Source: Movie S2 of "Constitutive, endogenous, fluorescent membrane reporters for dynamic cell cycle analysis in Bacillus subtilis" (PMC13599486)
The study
The authors look for a protein fusion that makes the membrane of the rod-shaped bacterium Bacillus subtilis fluoresce without added dye, and use it to follow growth and division of single cells in microfluidic channels.

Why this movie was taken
It is a high-zoom view of live cells confined in a narrow microfluidic channel, running left to right, and carrying two labels. PtsGΩmsfGFP (a fusion to a glucose transport protein) marks the membrane and appears green; mCherry-FtsZ marks the cell division protein FtsZ and appears red (the caption does not state the colours; this follows from the fluorophores). The strain is probably DB2118 (ΔepsH). It is a single two-colour panel. The methods give widefield fluorescence imaging at 30°C with one image every 2 min for the channel experiments; the movie itself has no printed clock. Scale bar 5 µm.

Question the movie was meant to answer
As cells grow in the channel, where and when do the membrane and FtsZ signals appear and change, how do the two relate in time at division sites, and how evenly is the membrane labelled?

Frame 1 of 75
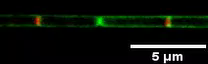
These Bacillus subtilis cells grow end to end as a chain of rods, and the frame catches neighbouring division sites at different stages. PtsG, a glucose transporter of the phosphotransferase system, sits in the cytoplasmic membrane, so its msfGFP fusion outlines each cell. FtsZ, a tubulin-like GTPase, is known to assemble into treadmilling filaments at midcell, where it recruits and guides the machinery that builds the septum. As the septum closes, FtsZ leaves and is reused at new sites. The movie tests whether PtsG reports this ingrowth faithfully, and how long after FtsZ arrives.

One completed or nearly completed septum is present: PtsG spans the full cell width, brightly because two membranes lie back to back and are seen edge-on, and little FtsZ remains there. About 4 to 4.6 µm to either side, FtsZ forms a compact band across each neighbouring cell. No other septum is visible within either cell, so these are probably the midcell rings of two sister cells. Some PtsG overlaps the bands, most clearly at the edges of one, which may mark early ingrowth. PtsG lines the side walls continuously but unevenly, and more weakly in one sister, through either lower abundance or slightly different focus.

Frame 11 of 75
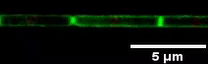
Both sister cells have finished dividing at nearly the same time, and their daughters are already preparing the next round. As FtsZ faded at each midcell site, PtsG filled in from the edges to a continuous bar across the cell. The rings dimmed and became compact before disappearing, within about 16 min at 2 min per frame, consistent with FtsZ narrowing with the ingrowing septum and then disassembling. FtsZ sits slightly to the same side of PtsG at both sites, probably a channel offset.

By now weak FtsZ patches appear near the middle of the daughters, including the two flanking the older septum, probably subunits released from the old rings reassembling. One daughter lengthened from about 4.5 to 5.8 µm, and growth pushes the chain along the channel.

The older septum is hourglass-shaped, with side walls pinched inward, whereas the new one is straight. Autolysins are probably splitting that older wall and rounding its poles.

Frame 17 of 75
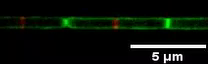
The daughters have turned their weak FtsZ patches into Z-rings, long before any new septum is visible. In the daughter between the two septa, FtsZ already spans the cell at the first time point after the last note, then roughly doubles in brightness over 10 min. Across the older septum, its neighbour lags: FtsZ stays faint and broad for about 10 min, then condenses into a band in the last frame. This fits treadmilling filaments bundling at midcell, a step that in other B. subtilis work needs treadmilling itself (PMC8079713) and is helped by FtsZ-binding proteins such as SepF and ZapA (PMC6126333).

The central daughter grew from about 5.8 to 6.75 µm in 12 min (doubling time about 58 min), with its ring close to the middle. No PtsG bar crosses either ring, so FtsZ leads visible ingrowth by at least 10 min in this cell; PtsG overlap is limited to the side walls.

The older septum keeps its pinched profile without clear further splitting, while the younger stays flat. The neighbour's side walls remain about half as bright yet no blurrier, so this cell probably carries less PtsG.

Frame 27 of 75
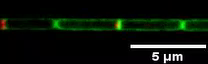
The central cell has moved from assembling its Z-ring to building a septum. PtsG first thickened where the ring meets the side walls, within about 4 to 6 min of the last note, then filled in to span the cell by about 14 min and kept brightening. FtsZ therefore led visible ingrowth here by roughly 15 min. Meanwhile FtsZ drew in from about 0.6 µm to 0.4 µm of the cell's width, as expected if it rides the inner edge of a closing annulus. It remains strong beside the new bar, so the septum is probably still closing: in widefield, an incomplete annulus seen edge-on can also look like a bar.

In the neighbour across the older septum, FtsZ has brightened steadily, but PtsG shows at most a trace at the ring's edges, so that cell keeps its lag.

Growth continues through septation: the central cell lengthened from about 6.7 to 8.4 µm in 20 min (doubling in about 65 min), with the septum near its middle. The younger septum, formerly flat, now has slightly pinched corners, suggesting that autolysins have begun splitting its wall. The neighbour's side walls remain dimmer.

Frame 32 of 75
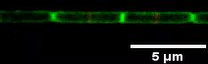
The central cell has finished its septum, and its two daughters are already gathering FtsZ for the next division. FtsZ weakened at the septum and was gone within about 4 to 6 min, while PtsG stayed as a bright, straight bar. FtsZ therefore outlasted the first full-width PtsG signal by roughly 10 min. It kept narrowing across the cell as it faded, which fits an annulus that was still closing; part of the delay could instead be FtsZ lingering at the new poles, where Min is known to disassemble it (PMC7078482). Counting from its assembly, this ring lasted about 34 min.

Faint FtsZ emerges at midcell in one daughter while the old ring is still fading, and in the other about 2 min later; both hold weak transverse bands by the end. This overlap fits subunits moving from the old ring to the new sites. Each band lies near the middle of a 4.6 µm daughter, as expected if Min proteins and nucleoid occlusion help place it. No PtsG ingrowth accompanies them.

The pair lengthened from about 8.4 to 9.2 µm, pushing the lagging neighbour's ring out of view, so its closure cannot be timed. The once-flat older septum keeps its pinched corners, but the newest shows none.

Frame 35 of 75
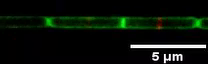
The two newest sister cells are falling out of step as they build their Z-rings. In the sister beside the once-flat septum, FtsZ has condensed from a weak patch into a brighter, beaded band across the cell, close to its middle. In the other sister, across the newest septum, FtsZ stays faint and fluctuates without a clear gain. Both divided from the same mother, so the difference probably lies in how quickly short FtsZ filaments bundle, or in how the FtsZ pool was shared. Focus could contribute, but both cells' walls look similarly sharp.

Neither ring has a PtsG bar: overlap is confined to the side walls, so FtsZ again leads visible ingrowth. Both sisters lengthened from about 4.6 to 4.9 µm in 6 min (doubling in about 60 min), so the lag in ring assembly does not reflect slower growth.

The once-flat septum is now notched at its edges and nearly X-shaped, consistent with continued autolysin splitting, while the newest remains straight.

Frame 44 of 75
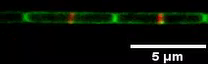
The lagging sister has now built its own Z-ring, while its twin has moved on to early septation. In the laggard, faint FtsZ gathered into a weak band within 4 to 6 min, then brightened clearly from about 10 to 12 min. Its FtsZ now matches the leader's level of some 10 to 14 min earlier and has risen along a similar course, so the delay looks like late assembly rather than failed assembly, and an unequal FtsZ share remains possible.

In the leader, FtsZ kept brightening and PtsG began to overlap the ring's edges after about 8 min. The overlap was fairly even at the two side walls for a few minutes and is now strongest at one. This probably marks new membrane folding inward; the asymmetry could be uneven ingrowth or a tilted ring. No PtsG bar spans either cell.

Both sisters grew from about 4.9 to 5.9 µm in 18 min (doubling in about 65 min), with both rings near midcell. The newest septum, straight before, now has slightly pinched corners, and the pole at the oldest septum looks rounder, consistent with progressive autolysin splitting.

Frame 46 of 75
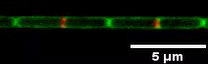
The leading sister is carrying its septum inward from both side walls. PtsG at its ring was strongest at one wall, but over these 4 min it strengthened again at the opposite wall and began to extend between them. It now mixes with FtsZ across much of the cell width, though at less than half the brightness of a finished septum. FtsZ meanwhile has drawn in slightly from the side walls. This favours ingrowth around the whole circumference, with the uneven look probably due to uneven ingrowth or a tilted ring. Both the bright FtsZ and the weak PtsG suggest an annulus still open at its centre. PtsG lies about 0.1 µm to one side of FtsZ, in the same sense as at the earlier septa, which fits a channel offset.

In the laggard, FtsZ still spans midcell, with PtsG overlap only at the ring's edges, so the stagger persists. Both sisters lengthened at similar rates, from about 5.9 to 6.2 µm in 4 min, so division timing again differs without a visible growth difference. The septum between them keeps its pinched corners.

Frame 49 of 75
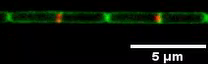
The leading sister has carried its ingrowing septum far enough for PtsG to form a thin, nearly continuous line across the cell. PtsG strengthened mainly in the last 4 min, while FtsZ stayed bright beside it but drew in from about 0.53 to 0.46 µm of the cell's width. The septum is therefore probably still constricting, with FtsZ at its inner edge. This line appears about 28 min after FtsZ condensed into a clear band, close to the roughly 24 min in the mother, so the sequence seems to keep similar timing across generations.

In the laggard, FtsZ has become a brighter, more even band, and weak PtsG overlap at its edges is growing slowly, which may mark the first ingrowth. No PtsG line spans it, so the stagger persists.

Both sisters lengthened from about 6.2 to 6.5 µm in 6 min, still matched. The septum between them keeps its pinched corners without clear further splitting, so wall separation is slow on this timescale.

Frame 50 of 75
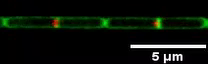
The leading sister is now closing its septum, and its Z-ring appears to be shrinking with it. In 2 min PtsG rose from a thin line to a bright bar across the full cell width, while FtsZ dimmed and drew in toward the middle, to about 0.33 µm of the cell's width from 0.46 µm. That is what a narrowing annulus seen edge-on should look like, with FtsZ riding the inner edge of the ingrowing membrane. FtsZ is still present, so closure is probably incomplete.

The laggard has probably begun ingrowth: PtsG has strengthened beside its ring at both side walls, with a weaker signal between them, while FtsZ remains strong. Its PtsG matches the leader's about 12 to 16 min earlier, so the stagger set at ring assembly has not shortened and seems to be carried forward into constriction.

The septum between the sisters looks more X-shaped, which fits slow wall splitting but could partly reflect focus.

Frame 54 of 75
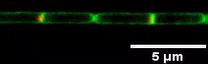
Both sisters are now closing their septa, the leader nearing completion while the laggard is partway. In the leader, PtsG thickened into a bright bar over 8 min as FtsZ faded to roughly half its peak beside it. FtsZ has thus persisted about 10 min beyond the first near-continuous PtsG line, much as in the mother. FtsZ stayed narrower than in the assembled ring, but its width fluctuated rather than shrinking steadily, so fading is the clearer change here.

In the laggard, PtsG extended from both side walls into a line across the cell, still brightest near one wall. FtsZ, which spanned about half a micrometre, is now more compact, as the leader's became at the same stage, consistent with a closing annulus. In PtsG and FtsZ together it resembles the leader about 6 to 10 min ago.

The leader lengthened from about 6.7 to 7.3 µm, so growth continues through septation. The septum between the sisters is now clearly X-shaped with tapering poles, supporting wall splitting over focus.

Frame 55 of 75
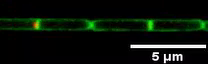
The leading sister has almost finished its septum, while the laggard is entering the late closing stage. In the leader, FtsZ has faded within 2 min to a faint trace beside a bright, straight PtsG bar, so its ring has largely disassembled. This comes about 12 min after the first near-continuous PtsG line and about 40 min after FtsZ condensed, slightly later than in the mother on both counts. No organised FtsZ band is visible yet in the leader's forming daughters; the released subunits are probably dispersed in the cytoplasm.

In the laggard, PtsG is no brighter overall but now runs more evenly from wall to wall, while FtsZ remains as a compact spot near the middle of the cell width. This fits FtsZ following a narrowing opening, and it resembles the leader about 8 to 10 min ago, so the stagger between the sisters persists.

The leader lengthened only slightly, from about 7.3 to 7.4 µm, and the X-shaped septum between the sisters shows no clear further splitting.

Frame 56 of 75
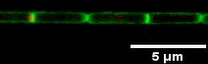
The leading sister has cleared the last FtsZ from its septum, and a faint FtsZ patch now lies near the middle of one daughter. The bright, straight PtsG bar remains, so FtsZ was lost about 14 min after the first near-continuous PtsG line. The patch is in the daughter beside the X-shaped septum, which is about 4.0 µm long. Its twin, about 3.5 µm, shows no clear band. This probably reflects released subunits gathering where Min and nucleoid occlusion allow, but one weak frame could be flicker. The slightly off-centre septum made these daughters unequal.

In the laggard, FtsZ has dimmed only modestly in 2 min, by some 15%, and still forms a compact signal beside the PtsG bar. Its ring is probably beginning to disassemble, although one step this small could also be flicker or softer focus.

The leader lengthened only from about 7.4 to 7.5 µm, and the septum between the sisters remains X-shaped.

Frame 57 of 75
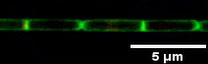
The longer daughter of the leading sister is turning its faint FtsZ patch into a nascent Z-ring. Over 2 min the patch became a weak, broken band reaching both side walls, within about 0.1 µm of the middle of this roughly 4.1 µm cell. Its persistence and transverse shape make flicker less likely than I allowed last time. FtsZ is probably reassembling from subunits freed by the old ring, and this comes within about 4 min of that ring's loss, much as in the previous generation. The shorter twin, about 3.6 µm, still has no clear band, so sisters are again falling out of step. Neither daughter shows PtsG ingrowth.

In the laggard, FtsZ has now dropped to less than half its peak, as a narrow remnant beside a PtsG bar that spans the cell and looks crisper. A second successive fall supports disassembly of its ring, though closure is not yet certain. The leader passed the same level about 5 min earlier.

The leader's septum stays straight and free of a distinct FtsZ band.

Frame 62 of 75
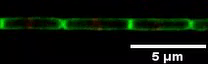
The laggard has finished dividing, and FtsZ is already gathering in its visible daughter. FtsZ faded beside the laggard's PtsG bar over about 6 min and was gone by 8 min, leaving a bright, straight septum. That is about 14 min after its first full-width PtsG line, matching the leader. The laggard's FtsZ had reached half its peak only about 5 min behind the leader's, but its last traces cleared more slowly, so the sisters finished about 10 min apart, the same stagger they showed at ring assembly.

In that daughter, weak FtsZ emerged near midcell 4 to 6 min into the interval, while a trace remained at the old ring. This overlap fits gradual transfer of subunits through the cytoplasm, though new synthesis may contribute.

The leader's longer daughter has kept its midcell band, which fluctuated and is only modestly stronger; its shorter twin shows just a faint patch. The laggard's daughter, although born later, has thus overtaken that twin, so division order alone does not set ring assembly. All three cells lengthened by 0.3 to 0.4 µm in 10 min, and none shows PtsG ingrowth.

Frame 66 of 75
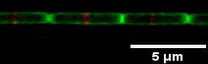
The longer daughter of the leading sister has consolidated its Z-ring. Its FtsZ was diffuse at the start, gathered at both side walls within about 4 min, and then filled in to the brightest and most compact band here, close to midcell. This fits short filaments bundling into a ring. The band comes about 16 to 20 min after the mother's ring vanished, later than the roughly 12 min in the previous generation. This cell was born shorter, and at about 4.8 µm it is now near the length at which its mother condensed FtsZ, so smaller daughters may need to grow first. The earlier lagging sister shows that length is not the whole explanation.

The laggard's daughter narrowed its FtsZ into a thin band without clearly brightening, so it has lost its lead. The shorter twin's signal flickered, then formed a weak band at about 4.4 µm.

No PtsG bar crosses these rings, so FtsZ again leads. Both leader daughters lengthened by about 0.35 µm in 8 min. The X-shaped septum looks broader, probably from softer focus rather than further splitting.

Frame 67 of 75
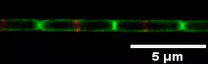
The longer leader daughter is holding its Z-ring at midcell rather than clearly adding to it. FtsZ still spans the cell, now more beaded and strongest near the two side walls, where PtsG overlaps it. That overlap could be the first membrane ingrowth, but a single frame cannot separate it from flicker, and no PtsG line crosses the ring. The shorter twin keeps a weak FtsZ band. Once the steady 0.1 µm offset between the two channels is allowed for, both sisters' rings lie about 0.1 µm from midcell, each toward the septum they share, so both are placed about equally well.

In the laggard's daughter, FtsZ is broader and somewhat stronger than the thin band seen before. This may reflect filaments still rearranging before they bundle tightly, though the ring now lies at the edge of view.

The leader's daughters reach about 4.9 and 4.5 µm, and growth continues to push the chain along. The X-shaped septum has become crisp again, supporting softer focus as the reason it looked broader.

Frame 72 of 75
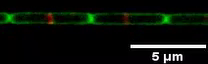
The longer leader daughter is maturing its Z-ring without yet building a visible septum. Its FtsZ changed from beaded, wall-weighted patches to a brighter, more continuous midcell band, mostly over the first 6 min, consistent with filaments bundling. PtsG overlap persists at one side wall, so flicker alone is less likely; ingrowth may be starting there. No PtsG line crosses the ring about 12 min after it condensed. The two previous generations took about 24 to 28 min, so this is not a delay.

The shorter twin's FtsZ fluctuated but remains a weaker band. With the channel offset allowed for, its ring lies within about 0.1 µm of midcell, as its twin's does, so poor placement does not explain its weakness. Nor does slow growth: it lengthened from about 4.5 to 5.0 µm, against 4.9 to 5.4 µm in the longer daughter. At a matched length near 5.0 µm it also holds less FtsZ than its twin did, so being shorter is not the whole reason.

The leader's septum now has pinched corners, probably from early autolysin splitting. The laggard's daughter has moved its ring out of view.

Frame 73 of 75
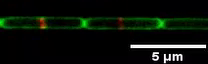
The longer leader daughter has abruptly strengthened its Z-ring and may be starting membrane ingrowth there. FtsZ rose by about a third in 2 min, so the ring is still gaining material, or has come into better focus. PtsG overlap, previously clearest at one side wall, now reaches a little into the FtsZ band from that wall and has also risen near the opposite one. The ring looks more beaded and kinked, which could reflect filaments rearranging or ingrowth at slightly different rates around the circumference. No PtsG line crosses it, and 2 min is too short to exclude flicker. At about 14 min after condensation, this would still precede the first near-continuous PtsG line by some 10 min if earlier timing holds.

The shorter twin keeps its weaker FtsZ band, close to midcell and with no PtsG ingrowth. Its FtsZ did not rise with its twin's, which makes a focus change across the chain less likely. The two cells reach about 5.5 and 5.1 µm, so both continue to elongate.

The leader's septum keeps its pinched corners and looks slightly more hourglass-shaped, supporting the earlier reading that autolysins have begun splitting its wall from the outside.

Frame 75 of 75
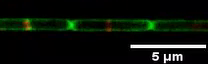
The longer leader daughter is probably starting septation at its Z-ring. PtsG overlap at both side walls now also reaches across much of the FtsZ band, while the FtsZ itself looks a little dimmer and more mixed. No separate PtsG line has formed about 18 min after condensation. Its mother carried similar PtsG at her ring about 6 to 14 min before her first near-continuous line, so timing close to the earlier 24 to 28 min remains plausible, but the movie ends too soon to test it.

The shorter twin grew from about 5.1 to 5.3 µm, yet its weak, well-centred FtsZ band only fluctuates. Its twin held about 1.6 times as much FtsZ at this length, much as the previous leader did relative to her laggard sister. Growth and ring maturation thus stay loosely coupled between sisters.

The leader's septum has opened from an hourglass toward an X about 38 min after losing FtsZ, similar to the preceding septum. Wall splitting by autolysins therefore probably follows FtsZ departure by tens of minutes.

Across the once-flat septum, growth brings a diffuse FtsZ patch into view, so its assembly time is unknown.

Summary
B. subtilis grows by elongating between repeated midcell divisions. FtsZ is known to form a treadmilling ring that starts septum synthesis (PMC8079713); PtsG, a membrane transporter, shows the membrane folding in. At the stated 2 min per frame the movie covers about 148 min. At the start, two sister cells carry Z-rings either side of an older septum; both finish dividing by about 20 min. A daughter then assembles a ring at about 22 min, shows full-width PtsG by 46 min and loses FtsZ by 56 to 58 min. Her daughters divide out of step: the leader condenses FtsZ by about 68 min, forms a PtsG line at 96 and clears FtsZ by 110; the laggard builds its ring at about 78 to 82 min and finishes near 120. Faint FtsZ reappears in new daughters as the old ring fades or within minutes, probably through subunit reuse, which in other work depends on Min (PMC7078482). The leader's longer daughter has a compact ring by 130 min and perhaps early ingrowth at 148. Cells keep lengthening through septation, doubling in roughly 57 to 73 min (mostly near 65), while older septa slowly split.

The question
FtsZ appears first, at midcell, as a weak patch that condenses into a band (frames 11–17, 35, 62–66). PtsG then thickens at the ring's edges and spans the cell about 24 to 28 min after condensation in two generations (frames 17–27, 35–49). As it does, FtsZ draws in from about 0.7 to 0.3 µm of the cell's width, as expected at the edge of a closing annulus. FtsZ persists another 10 to 14 min, then vanishes, leaving a bright PtsG bar (frames 27–32, 49–62); some of that time could be FtsZ lingering at finished poles. The steady 0.1 µm shift between the signals is a channel offset. PtsG labels side walls continuously but unevenly, and is brightest at septa, where two membranes lie together. The order is answered clearly; timing and evenness only partly, because few divisions are seen and widefield cannot show closure.

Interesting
First, sisters assembled rings about 10 min apart despite matched growth, and finished about 10 min apart, so the delay was set at assembly and carried through. In this pair and the next, the leading sister held about 1.6 times her twin's FtsZ at the same length, 5.2 to 5.4 µm. Unequal FtsZ inheritance or chromosome segregation timing could explain this. The stagger is clear, its cause a guess; quantifying FtsZ with a nucleoid label across many sister pairs, sorted by pole age, would test it.

Second, septa stayed straight after FtsZ left, became notched after roughly 25 to 30 min in three cases, then X-shaped; the leader's took about 38 min. Autolysins probably act on a delay. The shape change is fairly certain, the mechanism not; autolysin mutants such as lytF or lytE, with a wall label, would test it.

Third, the cell across the oldest septum had side walls about half as bright as its neighbour's for as long as it stayed in view (frames 1–44). Its walls were no blurrier, and cells later in the same stretch of channel were brighter, so it probably carried less PtsG, perhaps from uneven expression of the glucose transporter. Confidence is moderate for the difference being real and low for the cause (one cell); a second constitutive membrane label alongside PtsG would test it.

